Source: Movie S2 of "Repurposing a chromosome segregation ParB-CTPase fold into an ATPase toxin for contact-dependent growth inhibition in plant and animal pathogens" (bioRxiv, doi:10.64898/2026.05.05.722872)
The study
The authors examine ToxB, a ParB-like domain found at the C-terminus of some CdiA proteins of bacterial contact-dependent inhibition systems. They produce it inside Escherichia coli and follow what happens to single cells.

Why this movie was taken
To follow cell shape and cytoplasmic contents together during ToxB production. E. coli AB1157 carry pBAD33-toxB-vsvg (Erwinia amylovora ToxB, arabinose-inducible) and pSEVA251-mCherry (constitutive, cytoplasmic). They are in a microfluidic flow chamber, given LB and then LB with arabinose (0.2% in the methods, 0.4% in the legend). Single panel: phase contrast in grey overlaid with mCherry in magenta. The printed clock runs from 60 to 258 min over 67 frames, about 3 min apart (the methods say 5 min); whether it counts from arabinose addition is not stated. The scale bar is unlabelled; the related figure's legend gives 2 µm. No control cells without ToxB are identified in this movie.

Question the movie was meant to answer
What happens to the cells and their cytoplasmic mCherry signal over time during ToxB production?

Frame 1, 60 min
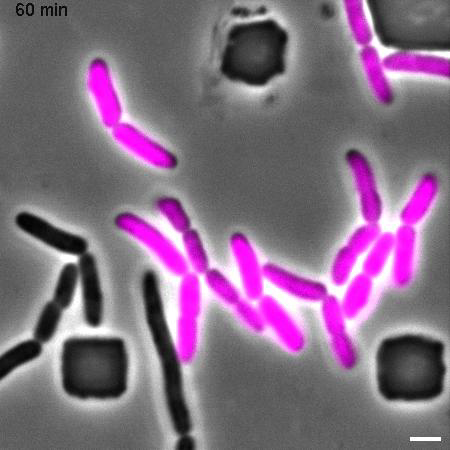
These E. coli are rod-shaped cells whose peptidoglycan wall holds their shape against turgor, while the inner membrane keeps proteins and ions inside. In rich medium such rods normally elongate, replicate and segregate their chromosomes, then divide at midcell. Arabinose switches on toxB from the pBAD promoter, so the experiment asks what this ParB-like domain does to a cell making it from within. ParB-family proteins typically bind DNA, so the chromosome is a plausible target, but nothing here labels DNA or ToxB. Cytoplasmic mCherry reports whether a cell keeps its contents: a sudden loss would suggest a breached envelope, whereas gradual dimming could also reflect dilution by growth or reduced synthesis.

At 60 min the cells look intact and have recently been proliferating. Most are smooth rods a few micrometres long, lying in end-to-end pairs and short chains, several with midcell constrictions. mCherry fills each labelled rod, and its level differs between lineages, probably through plasmid copy number or expression; the brightest cells appear saturated, which could hide modest changes. A neighbouring group lacks detectable mCherry yet is phase-dark, so its cytoplasm is still dense. These cells may have lost the reporter plasmid, and their toxB status is unknown. One of them is already about 10 µm long, hinting at delayed division.

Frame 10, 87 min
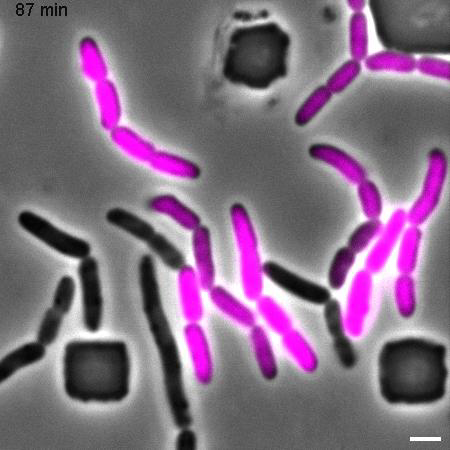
Individual cells now abruptly lose their cytoplasmic mCherry while keeping their rod shape, pointing to a breached inner membrane inside a wall that still holds. One member of an end-to-end pair empties between 69 and 72 min. As it does, its partner shortens from about 4.5 to 3.8 µm and brightens, regains its length by 84, then empties by 87. A transient turgor loss would fit, so failure may begin before protein can escape. A constricted rod in the left cluster, still lengthening until 69 min, loses signal from both halves between 72 and 78, so growth need not stop long before leakage. Dilution or halted synthesis cannot clear a protein that fast. The emptied cells turn somewhat greyer but stay darker than the medium, so much dense material remains.

Most other cells elongate, constrict and divide, with daughters often staying joined, and several dim gradually, consistent with dilution. The unlabelled cells were as phase-dense as intact ones at 60 min, and the longest lengthens from about 10.8 to 11.6 µm by 75 before stalling and turning patchy. They therefore more likely lacked reporter than had already leaked, though the others did not measurably grow. Onset is asynchronous, perhaps reflecting uneven ToxB levels; how ToxB would cause this is not shown.

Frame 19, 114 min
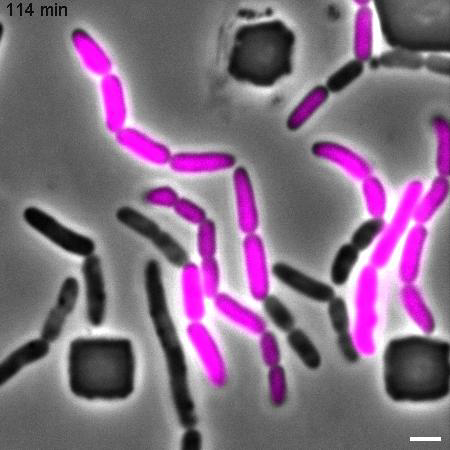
More cells lose envelope integrity while their walls keep the rod shape, and constricted sister cells often fail together. In the pair at the lower end of the central chain, both halves are bright at 102 min, dim at 105 and dark by 108, so mCherry drains within a few minutes. A dimmer pair on the right empties by 96 min. Sisters may share a cytoplasm through an unfinished septum, or inherit similar ToxB levels; yet in the upper-right chain, one cell empties between 111 and 114 min while its neighbour keeps its signal.

How much is lost varies. Most emptied cells stay fairly phase-dark, probably retaining ribosomes or nucleoid, but the two beside the large pillar drain between 90 and 93 min and are already pale by 96, suggesting wider loss of contents. A phase-dark sphere without mCherry sits at the pole of one of them from 111, perhaps shed envelope material or a body carried in by the flow.

Several survivors elongate and divide, their daughters remaining joined in chains. Others, such as the curved cell on the right, barely lengthen yet brighten, as expected if growth stalls while mCherry keeps accumulating. The lower central pair instead lengthened from about 5.6 µm at 87 min to 6.2 at 96 and stalled only for its last 10 min or so, so any arrest before leakage can be brief. No emptied cell recovers.

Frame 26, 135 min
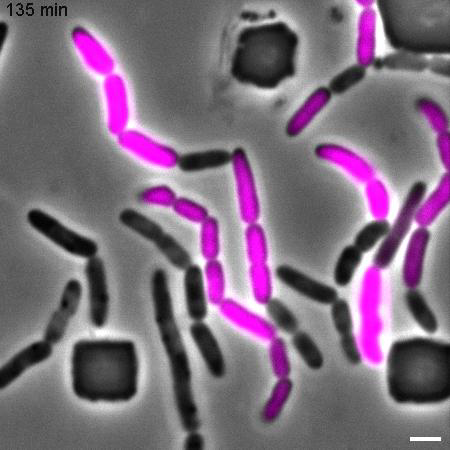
Envelope failure keeps spreading cell by cell. The last cell of the upper-left chain, the lower of the two bright sisters in the left cluster and the cell touching the right pillar all empty between 123 and 126 min. The upper sister holds its mCherry until 129 and is empty by 132, so these sisters already had separate cytoplasms and failed independently.

Leak rate also varies. The long straight cell on the right dims progressively from 126 to 135 min, too fast for dilution without growth, which suggests a smaller or partial breach; a neighbour dims sharply at 135. The newly emptied rods shorten in phase contrast as well as in mCherry: the lower sister goes from about 4.3 to 3.5 µm within 10 min, consistent with turgor loss relaxing a still-intact wall. They stay fairly phase-dark but begin to grey, while some older ones grow paler, suggesting slow further loss.

Shortening is not always followed at once by emptying. The curved cell and its sister shorten together by roughly a tenth at 123–126 min and recover by 132 with mCherry retained, probably another transient turgor loss.

Survivors diverge: the central chain still elongates modestly and one cell constricts, whereas the upper-left trio barely lengthens, probably arrested but sealed. The upper-left cell that just failed had been lengthening until about 120 min, so arrest is not a universal prelude.

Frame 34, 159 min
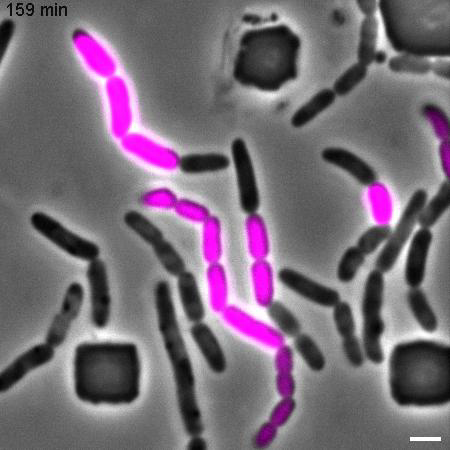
The breach now reaches bright cells in different growth states. The curved cell, which had barely lengthened for a long time, empties between 147 and 150 min, fitting arrest before leakage; its sister keeps its mCherry, so their cytoplasms were already separate. The top cell of the central chain differs. It lengthens to about 5.0 µm at 144, shortens to roughly 4.3 by 147–153, re-extends by 156 and is empty by 159. Shortening with mCherry retained suggests a temporary turgor loss before a protein-sized breach. The saturated rod by the right pillar drains between 147 and 153.

A bulging form of failure also appears. While the slanted cell at the right edge drains from 135 to 147 min, a large mCherry-filled body swells beside its far pole from 138 to 144 and is gone by 147. Cytoplasm and membrane probably bulged through a local gap in the wall, although the frame edge hides which cell it came from. From 153 the curved cell's sister carries a faint one-sided mCherry bulge.

The long straight cell is empty by 138 min. Both fully visible labelled cells in the upper-right chain are empty by 144; the upper one turns pale within about 15 min while the lower stays phase-dark, so later loss of dense material also differs between cells.

The two dim cells ending the neighbouring chain lengthen and constrict, so division machinery still works there. The upper-left trio remains sealed but scarcely grows, probably accumulating mCherry.

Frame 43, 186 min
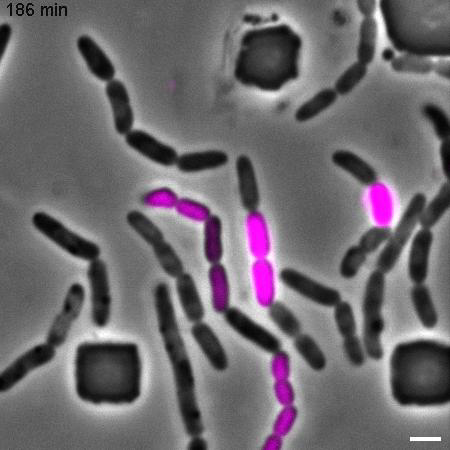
The stalled but sealed cells now fail in quick succession, supporting arrest before leakage in this group. In the upper-left trio, which held nearly constant length while bright, the middle cell empties between 162 and 165 min, the top one between 171 and 174 and the lowest between 180 and 183, so each had its own cytoplasm and timing. The long oblique cell of the chain beside the central one empties between 168 and 174. Its two upper neighbours dim together at 186, apparently caught mid-leak. The moderately labelled pair at the right edge also empties between 183 and 186, so strong mCherry accumulation is not required. A small mCherry knob beside that pair at 183 immediately precedes the loss and leaves a faint body nearby, suggesting local extrusion of cytoplasm.

Envelope collapse appears staged. The cell above the bright central pair, already drained at 159, then shortens and turns paler, and the drained curved cell shrinks from about 3.6 to 3.0 µm. Saturated glare cannot explain this; continued solute loss and wall relaxation probably do.

The remaining labelled cells retain mCherry. The central pair, the curved cell's sister and the constricted lower chain brighten with little lengthening, suggesting growth is slowing there too. The sister still carries its one-sided bulge, so a bulged cell can hold its contents for at least half an hour.

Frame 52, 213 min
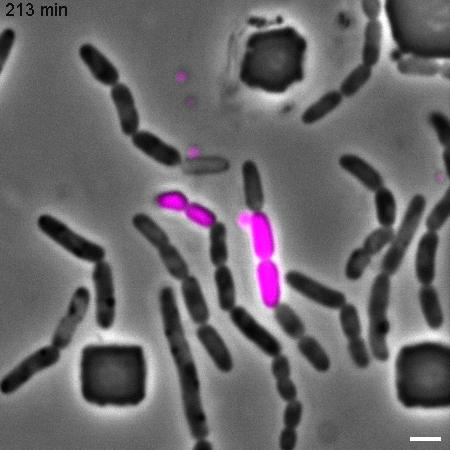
Bulging now affects the upper cell of the bright central pair: still full of mCherry, it pushes out a bleb beside its pole at 210 min, larger and phase-dark at 213. Turgor is probably forcing cytoplasm and membrane through a local gap in the peptidoglycan, so the wall does not hold everywhere before leakage. Under β-lactams, E. coli bulges similarly appear and swell over minutes before explosive lysis (PMC8372035), but bulging alone does not identify the lesion here. The curved cell's sister, bulged on one side since 153, was nearly drained by 192 and dark by 195, so its bulge preceded general leakage by almost 40 min.

The lower constricted chain also fails: its upper two cells are nearly drained at 189, its lower ones by 192, perhaps because each set shares an unfinished septum or similar inherited ToxB levels. The two cells dimming at 186 also finish emptying.

Phase density fails separately. The last upper-left cell, drained since about 126, turns into a pale rod-shaped ghost between 198 and 201 min, so dense contents can escape abruptly over an hour after mCherry. Small mCherry spots outside cells may be shed vesicles. Only the central pair and a dimmer pair stay clearly labelled, barely lengthening.

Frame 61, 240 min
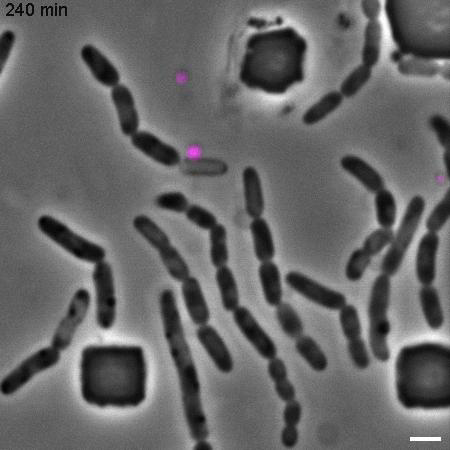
The last clearly labelled cells lose envelope integrity, so none in view visibly retains cytoplasmic mCherry by 225 min. The bright central pair drains almost completely between 213 and 216 min. Its lower cell empties at least as fast as the blebbed upper one, with no visible bleb of its own, so blebbing is not required for leakage. The tapered, dimmer pair empties between 222 and 225, again as sisters.

The bleb stays much brighter than its draining parent, implying that a resealed membrane has separated their contents. It therefore did not simply burst and empty the cell. From a compact, phase-dark knob at 213 it swells into a pale sphere roughly twice as wide, about 1.3–1.5 µm, by 222, as osmotic water entry into an unwalled body would predict. Its mCherry fades over the same period and is undetectable by 237, leaving a faint ghost, probably through slow leakage as well as swelling. A spot beside the pale upper-left ghost cell meanwhile brightens, arguing against bleaching alone and consistent with a sealed vesicle, though focus could contribute.

The newly emptied cells keep their rod or tapered shapes and phase density, so walls and dense contents outlast the membrane barrier. No cell refills or resumes growth.

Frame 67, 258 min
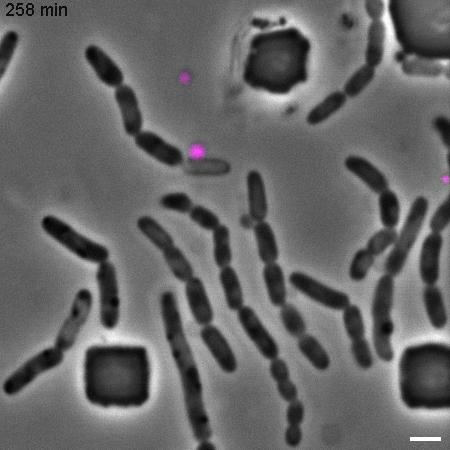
The population has reached a terminal state: no cell grows, divides or regains mCherry between 240 and 258 min, so the drained cells show no sign of resealing and refilling. Their peptidoglycan still preserves rods, chains and unfinished constrictions. No further cell turns into a pale ghost, and the dense contents stay patchy, with paler stretches and dark granules in the long lower cell, possibly condensed nucleoid or protein aggregates.

Small mCherry-positive bodies outside the cells persist, the one beside the ghost cell staying bright, so they are probably sealed vesicles. The spot at the right edge brightens, more likely through focus or position than synthesis. The bleb remnant becomes a smaller, darker sphere, so its earlier fading was not complete disintegration; it may be condensing or moving into focus.

Overall, asynchronous mCherry loss, often after growth slowed, preceded the slower loss of dense contents. Without a no-ToxB control or a DNA label, this movie cannot show whether ToxB attacks the envelope directly or damages something upstream, such as the chromosome.

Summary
*E. coli* normally keeps its cytoplasm behind the inner membrane while a peptidoglycan wall bears turgor. During *toxB* induction these two functions came apart. At 60 min most cells were mCherry-filled rods; one group was unlabelled but equally phase-dense, and its longest cell still grew, so it probably lacked reporter. From 69–72 min, labelled cells emptied one by one, usually within minutes, too fast for dilution or halted synthesis. Leakage through a breached envelope fits best. Cells elongated and divided early on, with daughters staying joined in chains. Some later survivors stalled while brightening, then emptied; others lengthened until shortly before. The upper-left trio failed between 162 and 183 min and the bright central pair between 213 and 216; no cell in view clearly retained mCherry by 225.

Walls mostly kept their rod shape, although drained cells shortened. Bulges appeared at 138–144, from 153 and at 210 min. Density fell partly after mCherry loss, but only a few cells became pale. No drained cell regrew or refilled by 258 min.

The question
The movie clearly answers the descriptive question: cytoplasmic mCherry disappears abruptly and asynchronously, sometimes after growth arrest, leaving mostly intact, fairly phase-dark rods in chains. The labelled cells at 60 min, the mixed population at 114 and 159, the last bright cells at 213 and the drained population at 258 show this; 102–108 and 213–216 min show the rapid losses.

It only partly answers whether ToxB is responsible, because it has no control without ToxB. The study's Movie S1, which shows ToxB-producing cells in phase contrast alone, also shows chaining and paling, and its supplement reports propidium iodide entering ToxB-producing but not control cells, which supports a ToxB effect. Nothing here labels DNA, membrane or ToxB, so the primary target remains unknown.

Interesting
1. Contents leave in stages. The last upper-left cell lost mCherry by 126 min but became a ghost only at 198–201. Soluble protein may escape first, while ribosomes or nucleoid remain until a larger breach. The order is clear, the identities speculative. In the study's Movie S3, HU-GFP-marked nucleoids condense before the signal fades and cells pale, so the nucleoid is altered too. Test with fluorescent proteins of different sizes and ribosome and DNA labels in the same cell.

2. Arrest before leakage is variable. The upper-left trio and curved cell stalled and brightened long before emptying, but the lower central pair grew from 3.8 to 6.2 µm and stalled only about 10 min. Several cells shortened with mCherry retained, recovered, and later emptied, suggesting reversible turgor loss. I am confident of the lengths, less of the cause. Test with single-cell growth rates, unsaturated mCherry, membrane-potential dyes and SOS reporters.

3. Blebs are recurrent and local. One cell kept its mCherry for almost 40 min after bulging, and the 210 min bleb outlasted its draining parent and swelled, so membrane probably resealed around cytoplasm. Yet many cells emptied without a visible bleb. Test with inner- and outer-membrane markers, a peptidoglycan label and faster imaging.

